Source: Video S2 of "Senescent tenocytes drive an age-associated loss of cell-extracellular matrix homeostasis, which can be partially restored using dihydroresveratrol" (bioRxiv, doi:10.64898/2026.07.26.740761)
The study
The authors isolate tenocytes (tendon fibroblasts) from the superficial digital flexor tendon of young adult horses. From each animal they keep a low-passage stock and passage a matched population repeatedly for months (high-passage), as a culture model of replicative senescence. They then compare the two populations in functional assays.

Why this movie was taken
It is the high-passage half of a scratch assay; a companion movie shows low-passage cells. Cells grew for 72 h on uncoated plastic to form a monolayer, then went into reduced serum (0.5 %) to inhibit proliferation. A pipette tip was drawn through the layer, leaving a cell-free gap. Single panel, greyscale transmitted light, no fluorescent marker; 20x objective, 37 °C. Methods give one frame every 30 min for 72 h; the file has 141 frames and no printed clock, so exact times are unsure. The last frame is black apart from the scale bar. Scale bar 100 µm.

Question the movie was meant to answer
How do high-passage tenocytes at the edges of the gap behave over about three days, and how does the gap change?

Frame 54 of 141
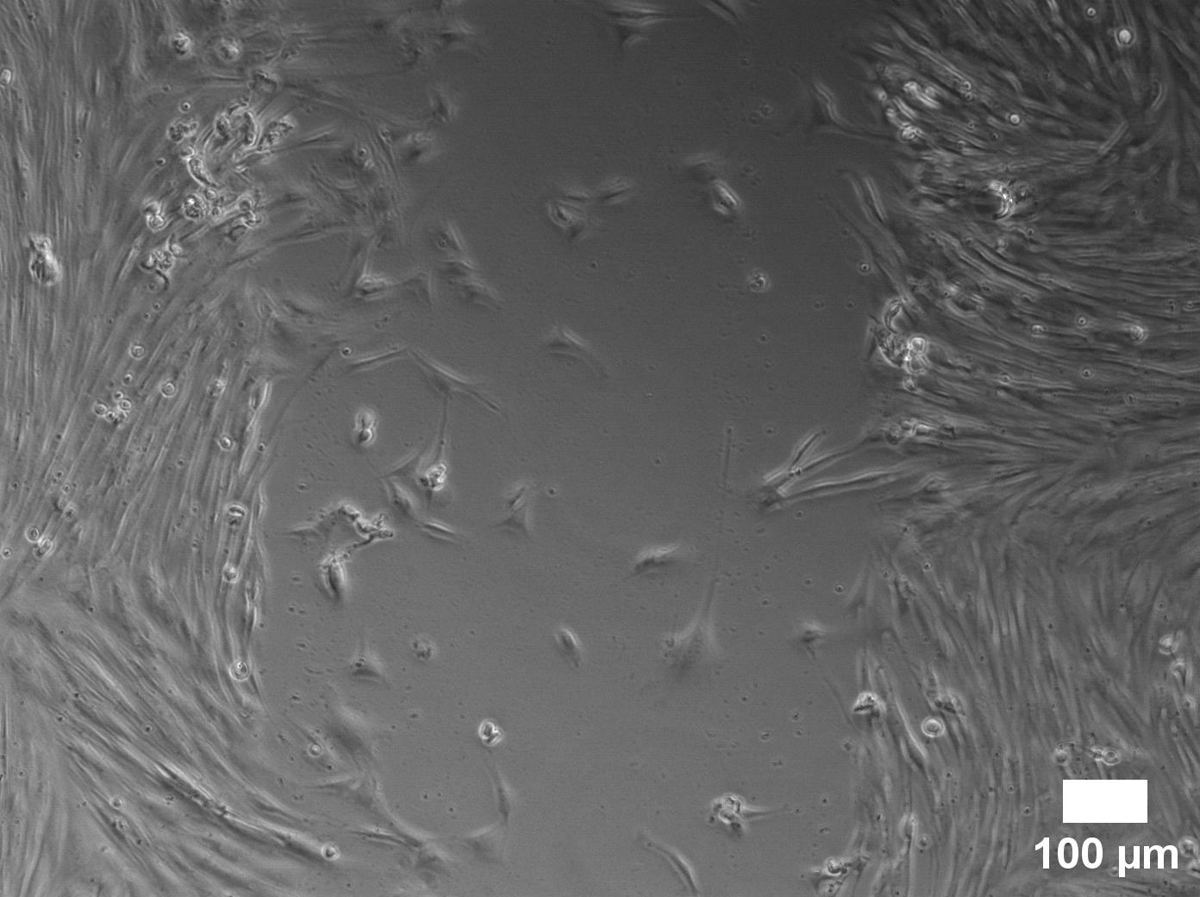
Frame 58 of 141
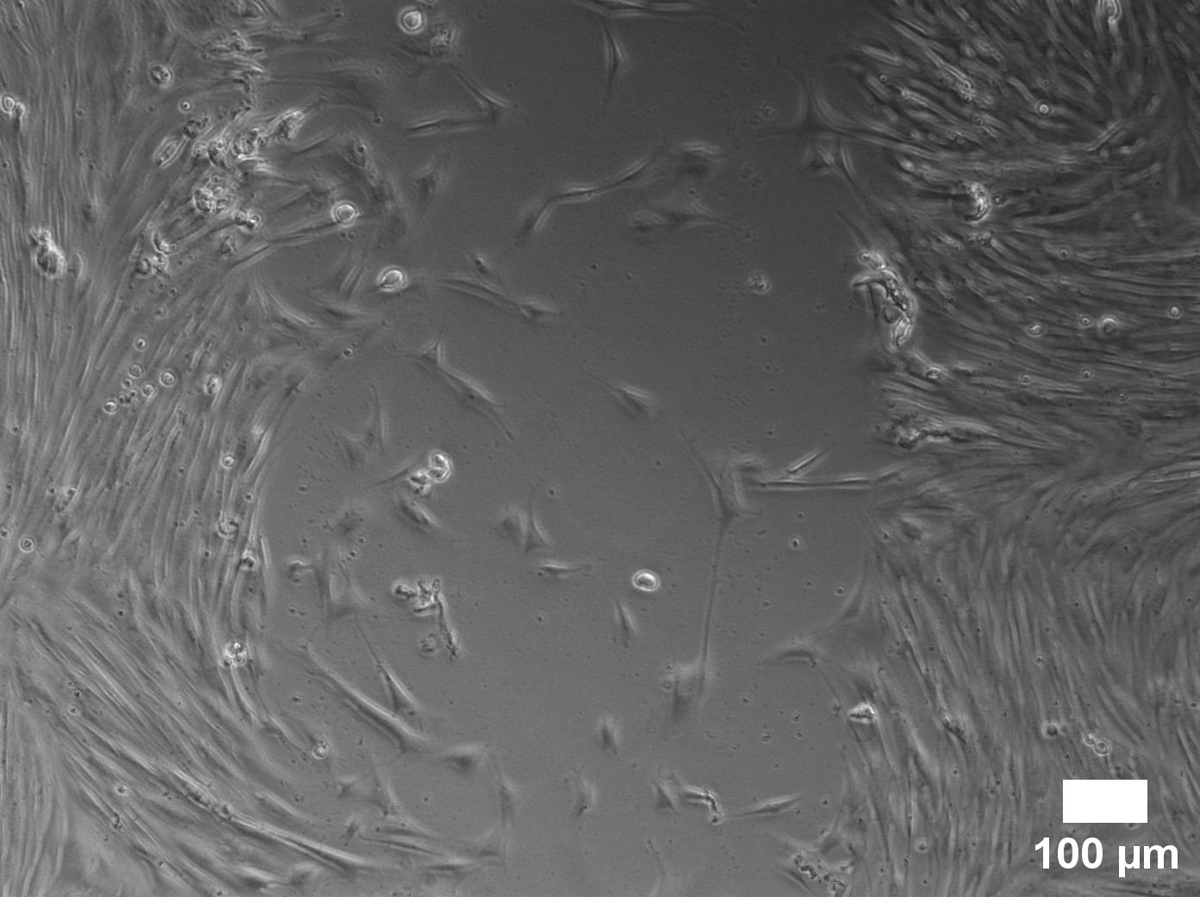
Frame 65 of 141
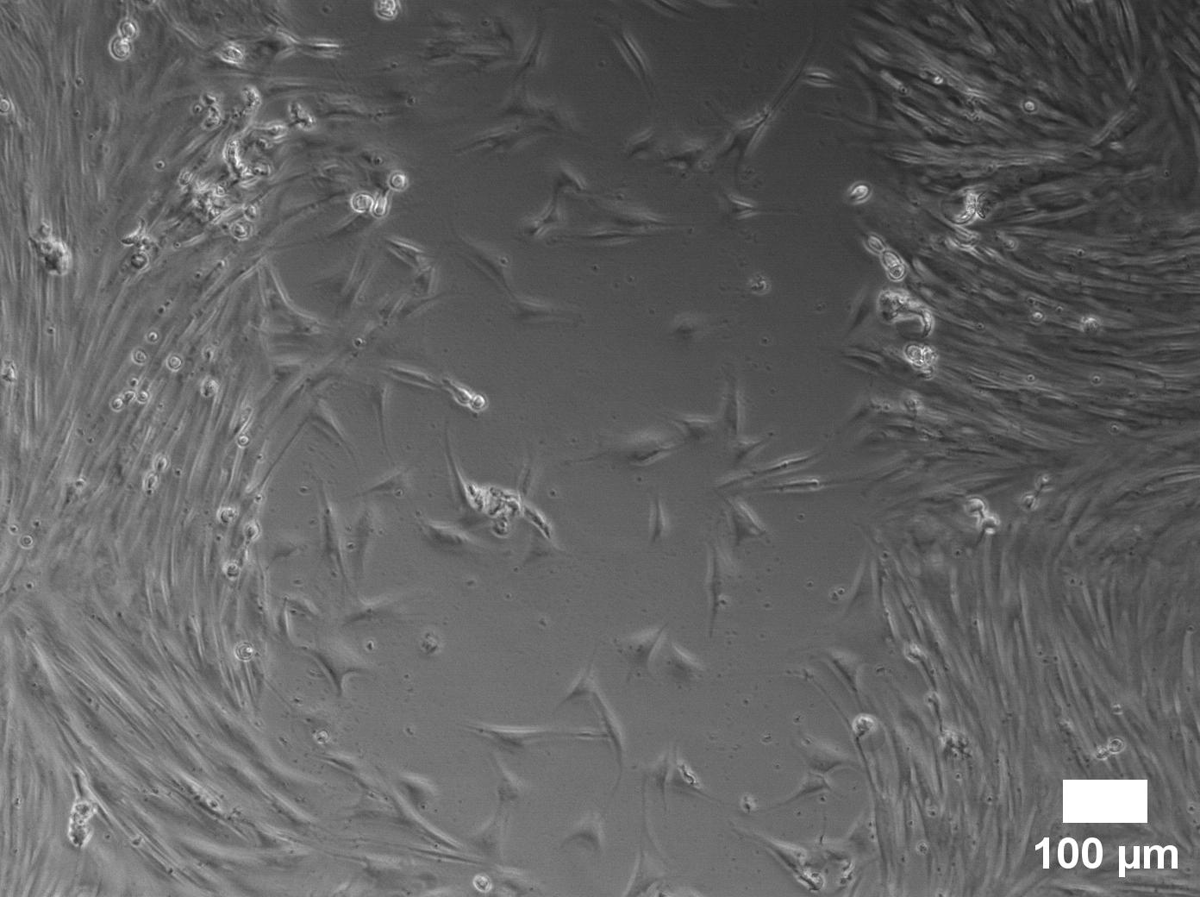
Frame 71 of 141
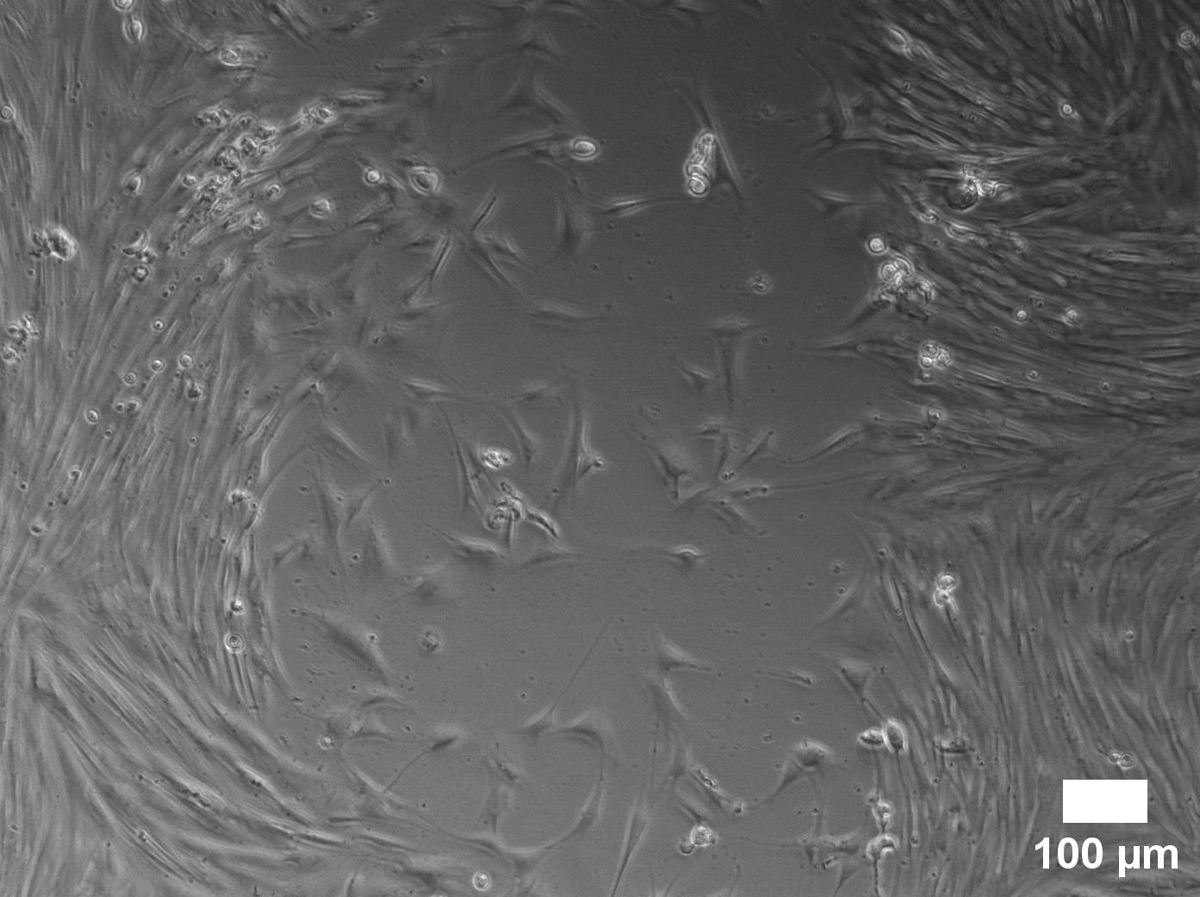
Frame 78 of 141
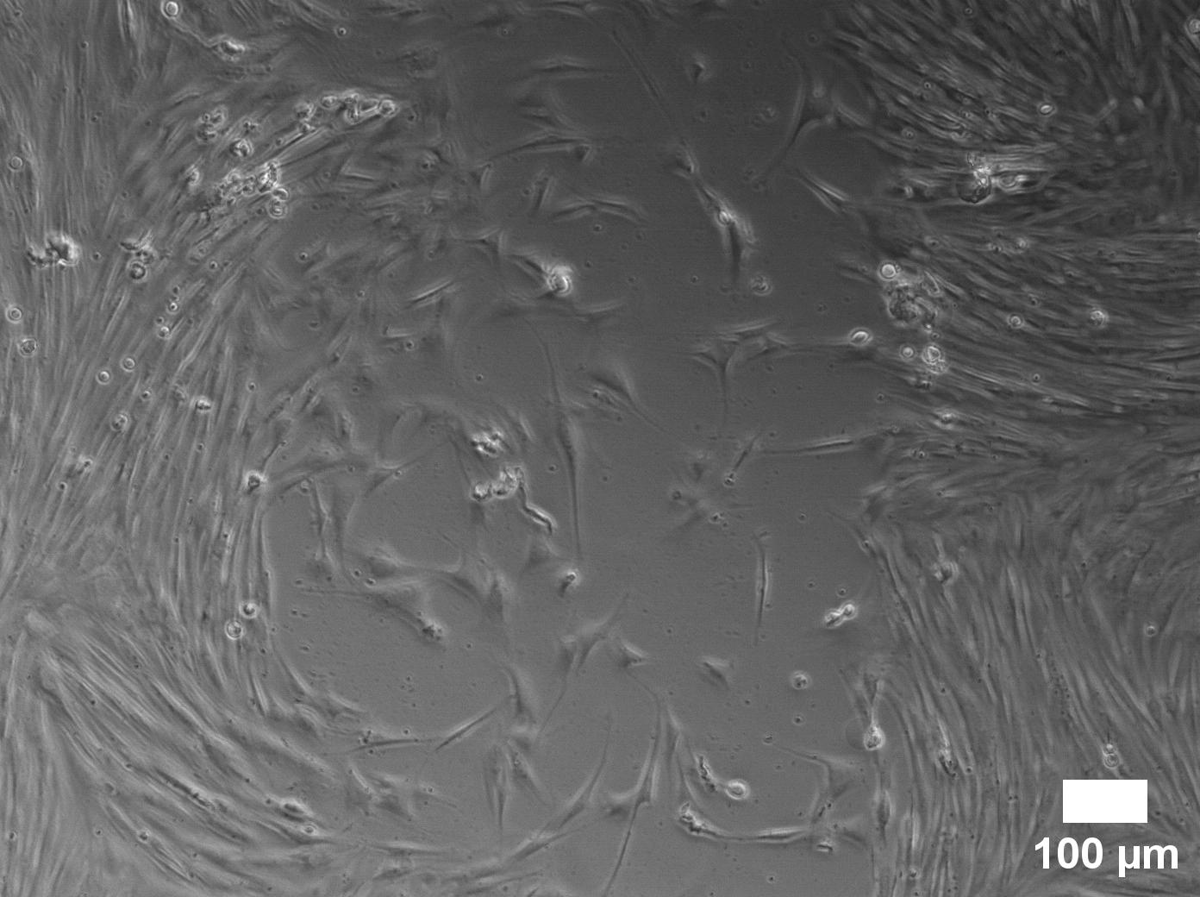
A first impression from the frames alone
The non-advancing edge may hide tangential flow that reverses: a rounded body rides along it and back. Seen: this edge stays within reading error of the original cut line for about 70 nominal hours. A cell-sized, ringed refractile body on its margin cells does move. It drifts roughly 100 µm one way along the cut between frames 53 and about 89, reverses near frames 89-91, and has returned roughly as far by frames 121-125. It shifts little across the cut. A second body on the same margin also moves up and down along the cell axis. Inference: the margin cells may be crawling lengthwise, so the edge is motile but its motion is confined to the cell axis instead of blocked. The notes treated this edge as nearly fixed. Identity between sampled frames is inferred, and the body could be cargo moved by one cell.

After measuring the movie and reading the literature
Two round bodies shuttle along a stalled edge
Beside a scratch in a tendon-cell sheet, two round bodies travel more than 80 µm along the wound edge and back while a third body about 35 µm deeper stays put, so they probably ride on single cells and do not show a sheet-wide flow that reverses.

The first reader saw a round, bright body travel along a nearly fixed scratch edge and come back, and guessed that the edge hides a reversing flow. The travel is real. Viewed frame by frame, a ringed body (A) moves 145 µm along the cut, turns at frame 88 and returns about 150 µm by frame 125. A second (B) rises 134 µm, turns at frame 90 and returns 86 µm. That is 2 of 4 bodies followed here, on one edge of one field. Stage drift is about 15 px in all, mostly earlier.

The reversing-flow idea fares poorly. While A and B moved 71-76 µm, a third body about 35 µm deeper moved 5 µm, though it was followed for only eight frames. Deep cell texture moved with the bodies in only 9 of 57 (A) and 7 of 49 (B) fast frames. Mean texture along the margin did shift sign modestly around the turn, which is the one point in favour.

What moves the bodies is less certain than my first draft said. If they were simply carried, the texture of their own file should move with them. For B's return it did, in 9 of 10 fast frames. Over the whole period it did so in 27 of 47 frames for B and 26 of 55 for A, at a small fraction of body speed. Of three divisions at or beside A, it left with a daughter once (frames 118-121), separated from the dividing cell once (50-52), and one is unclear (58). So part of A's return comes with a division. A also jumped 34-49 µm in one frame. I therefore put carriage by one or a few crawling or dividing hosts at 55%, and partial rolling or hopping at 25%. A narrow file reversing together is possible, but A and B touch, so their near-simultaneous turns are not independent.

Nothing is labelled, so attachment, engulfment and host crawling are untested. Margin texture moves more along than across, equally up and down, which suggests two-way crawling, but striped cells inflate such a measure. The Lo-P movie could not serve as a control because the tracker failed on the known body.

The paper shows this field in Figs 4A and S3A and measures closure only. Back-and-forth crawling in aligned cells is known (PMC11923915), as are antiparallel streams (PMC9120158) and corpse dragging near a scratch (PMC3312890). What is left is a single new instance: gap area alone does not record motion along the edge.

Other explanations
1. Bodies partly roll, slide or hop between cells (about 25%). For: low texture/body ratio, the 34-49 µm step, separation from the dividing cell at frames 50-52. Against: sustained axis-following, B's return leg 9/10.
2. A narrow file of margin cells that moves and reverses together (about 12%). For: A and B turn within 2 frames; D r = 0.59. Against: A and B touch, D moves little, own-file texture agrees with A in only 26/55 frames.
3. Sheet-scale reversing tangential flow (about 5%). For: texture median at 600-660 px goes from -0.8 (frames 70-80) to +1.6 and +1.2 µm/frame (89-106). Against: +0.4 in 80-89 while bodies move at -9 to -10; C still; deep texture agrees in 9/57 and 7/49 frames.
4. Identity swap or stage drift (about 3%): call-by-call viewing shows one ringed body; the specks stay.
General limit: margin texture is more mobile along than across (2.6 vs 1.6 µm/frame), up and down 21%/21%, which suggests two-way crawling, but striped texture inflates along-axis noise and one speck control reached 1.6 along and 3.4 across.

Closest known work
Nearest opened: PMC11923915 (passages read): neural progenitors travel back and forth along the nematic axis, reversing every 1-2 h. Same: reversal along the cell axis in dense aligned cells. Differs: nuclei in ratchet channels; here bodies on a free scratch edge, legs of about 8-18 h.
PMC9120158 (passages read): endothelial sheets on grooves form antiparallel streams 100-150 µm wide; cells reverse without turning. Differs: grooves, wide persistent streams.
PMC3312890 (passages read): astrocytes near a scratch adhere to, drag and engulf dead cells. Differs: non-migrating astrocytes, gathering to the cell body.
PMC5712531 (search summary only): fibroblasts as non-professional phagocytes. PMC5624876 (search summary only): entosis in tumour lines.
Left as new: only this instance, in tenocytes at a stalled scratch edge. No tenocyte report found in limited searches.

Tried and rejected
Free-running template tracking jumped from A to B at about frame 82 and lost B after about 103; replaced by hand-read waypoints. Automatic tracking of both movies failed its positive control, body A, so its absence of long excursions in Hi-P is not counted. Automatic edge position too noisy. PIV positive control on body A only r = 0.69, with large steps near or beyond the search range. Lo-P candidate crops unresolvable. Texture-direction count did not support carriage of A.

